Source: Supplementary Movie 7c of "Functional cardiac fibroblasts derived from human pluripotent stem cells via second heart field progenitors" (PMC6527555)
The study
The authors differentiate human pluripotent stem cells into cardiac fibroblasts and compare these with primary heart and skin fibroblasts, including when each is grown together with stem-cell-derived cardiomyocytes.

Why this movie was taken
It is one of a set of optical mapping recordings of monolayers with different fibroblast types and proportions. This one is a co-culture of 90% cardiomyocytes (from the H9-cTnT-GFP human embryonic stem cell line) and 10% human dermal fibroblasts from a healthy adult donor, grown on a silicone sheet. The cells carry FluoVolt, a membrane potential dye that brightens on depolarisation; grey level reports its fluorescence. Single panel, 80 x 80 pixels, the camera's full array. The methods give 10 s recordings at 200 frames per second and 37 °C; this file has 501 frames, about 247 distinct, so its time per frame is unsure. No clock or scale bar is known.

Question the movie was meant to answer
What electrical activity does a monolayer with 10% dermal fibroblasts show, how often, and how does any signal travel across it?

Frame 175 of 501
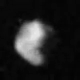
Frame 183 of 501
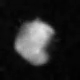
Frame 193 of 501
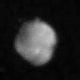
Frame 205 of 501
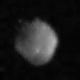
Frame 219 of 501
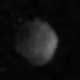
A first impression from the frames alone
The third marginal group fires earlier from one beat to the next, with an apparent cycle shorter than the focus's. Seen: the focus fires at about frames 139 and 376, a cycle of about 237. The third group first shows at about frames 174-175 and 402-403, a cycle of about 228. Its lag behind the focus falls from about 35 to about 26 frames. In beat 1 it barely leads the front; at frame 407 it is a separate depolarised spot with dim cells between it and the front. Inference: a fixed conduction path should keep the lag nearly constant, so a locally pacing group near threshold fits better. If the phase kept shifting at this rate, the group could overtake the focus within a few more beats and move the leading pacemaker. Two beats cannot separate a trend from beat-to-beat jitter or variable conduction through unresolved cells.

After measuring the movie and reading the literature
Second firing site gains on the leading one
In one sheet of lab-grown human heart cells with 10% skin fibroblasts, a spot at the far edge fired about 6 frames (about 30 ms if 200 frames per second) earlier relative to the leading site on the second of two beats, while most of the sheet kept its timing to about 1 frame.

The tests that would establish a second pacemaker (pacing the leader, cutting between the sites, following the lag for ten seconds) cannot be run on this file, which shows two upstrokes. What follows is one shift, in one beat pair, of one monolayer.

A normal sheet of heart cells follows its earliest site. Here a left-margin focus leads both beats and a spot on the far upper right lights late. That spot's lag falls from 33.1 to 25.8 frames at half-height, and by 4-8 frames under seven criteria. Its interval is about 231 frames, against 237.5 +/- 0.65 in 104 overlapping discs elsewhere. With separate discs over the whole patch, 2 of 48 deviate by more than 4 frames, both in that sector, at four thresholds; at 10% the result changes to lower-right edge discs, where a weak early foot is seen. In beat 2 the cells between front and spot fire after the spot, so excitation leaves it outward; in beat 1 the margin fires almost together. The neighbouring front keeps its pace. Duplicate frames and codec refreshes do not account for it.

A locally automatic site locked loosely to the leader fits best, but this is inferred. The diastolic slope gave no consistent sign of pacing, the spot's foot begins as the front nears, and a hidden strand with variable delay remains possible. The interval of 231 frames is not an intrinsic period, and two beats cannot show a trend.

Other recordings limit the claim. Beat pairs with any such deviation number 1 of 5 in 7a, 0 of 16 in 7b and 0 of 7 in movie 6. In 7a, with stem-cell-derived cardiac fibroblasts, a left-margin site passes from 4.4 frames behind the central one to 2.1 ahead and then 4.2-5.1 ahead. A leader change therefore can occur in these cultures, but it happens mostly in one beat and then holds, which speaks against steady drift. No second 10% dermal recording was available, so fibroblast type cannot be linked to it.

The source paper reports rate, velocity and fibrillatory conduction; no passage found, nor Fig. 10, describes several foci or a moving lag. The nearest opened result is PMC4452796, multiple sites and changes of driver in rat monolayers on silicone; PMC9541716 reports edge origins that switch in mouse cultures. What is left is a measured human co-culture example of known behaviour.

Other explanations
1. Conduction through an unresolved strand with variable delay (about 20%). For: 80 x 80 pixels; no pacing or cutting test. Against: no visible path, and it would have to change by 6-7 frames while most tissue holds to about 1. Not excluded.
2. Near-threshold tissue triggered by the front's electrotonic foot or by stretch, with no independent clock (about 10%). For: the site's foot starts near frames 166 and 398, as the front nears; early faint foot on the right edge too. Against: gap cells nearer the front fire after the spot in beat 2.
3. Jitter of a real pacemaker, not a trend: compatible with the best explanation, and not separable with two beats.
4. Wave from tissue not seen in the patch (under 5%): the patch looks like one plated drop.
5. Compression, noise or threshold choice (under 3%): 2 of 48 discs, same sector, at four thresholds; 0 of 16 and 0 of 7 control beat pairs in 7b and 6. Those two movies are AVIs read every fourth frame, so they control the method, not the mp4 codec.

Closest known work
Nearest: PMC4452796 (opened, passages). Neonatal rat cardiomyocyte monolayers on PDMS, 2.8 activation sites against 1.3 on glass, with different sites taking over the drive; calcium imaging. Same: several sites and leader changes on silicone. Left as new: human stem-cell cardiomyocytes with fibroblasts, voltage imaging, and a measured lag shift within one beat pair.
PMC9541716 (opened, passages): murine cultures on electrode arrays; origin at the edge, switching often; takeover by another region is discussed; blebbistatin reduces switching. Differs: mouse, electrodes, origin inferred from slowness.
PMC5339708 (opened, passages): hPSC-CM pacemaking cells at the array edge, stable over 20 minutes. Differs: one source.
PMC10480244 (opened, passages): human myofibroblasts raise hiPSC-CM beating in contact. Differs: no competing foci in the passages read.
PMC12900431 (not opened): phase response of hiPSC-CM spheroids.

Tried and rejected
Beat 0 tail timing: poor and conflicting matches. Diastolic slope: inconsistent. First map of movie 6 included a dim side island with invalid times; redone without it, 0 of 7 pairs deviate. First 7a pass lost beats at window limits and called several minima; redone with six beats. In 7b the earliest disc moves slightly after beat 2 (row 27 column 12 to row 32 column 17), near the 4-frame sampling limit, so not claimed as a leader change. Movie 8a refused.

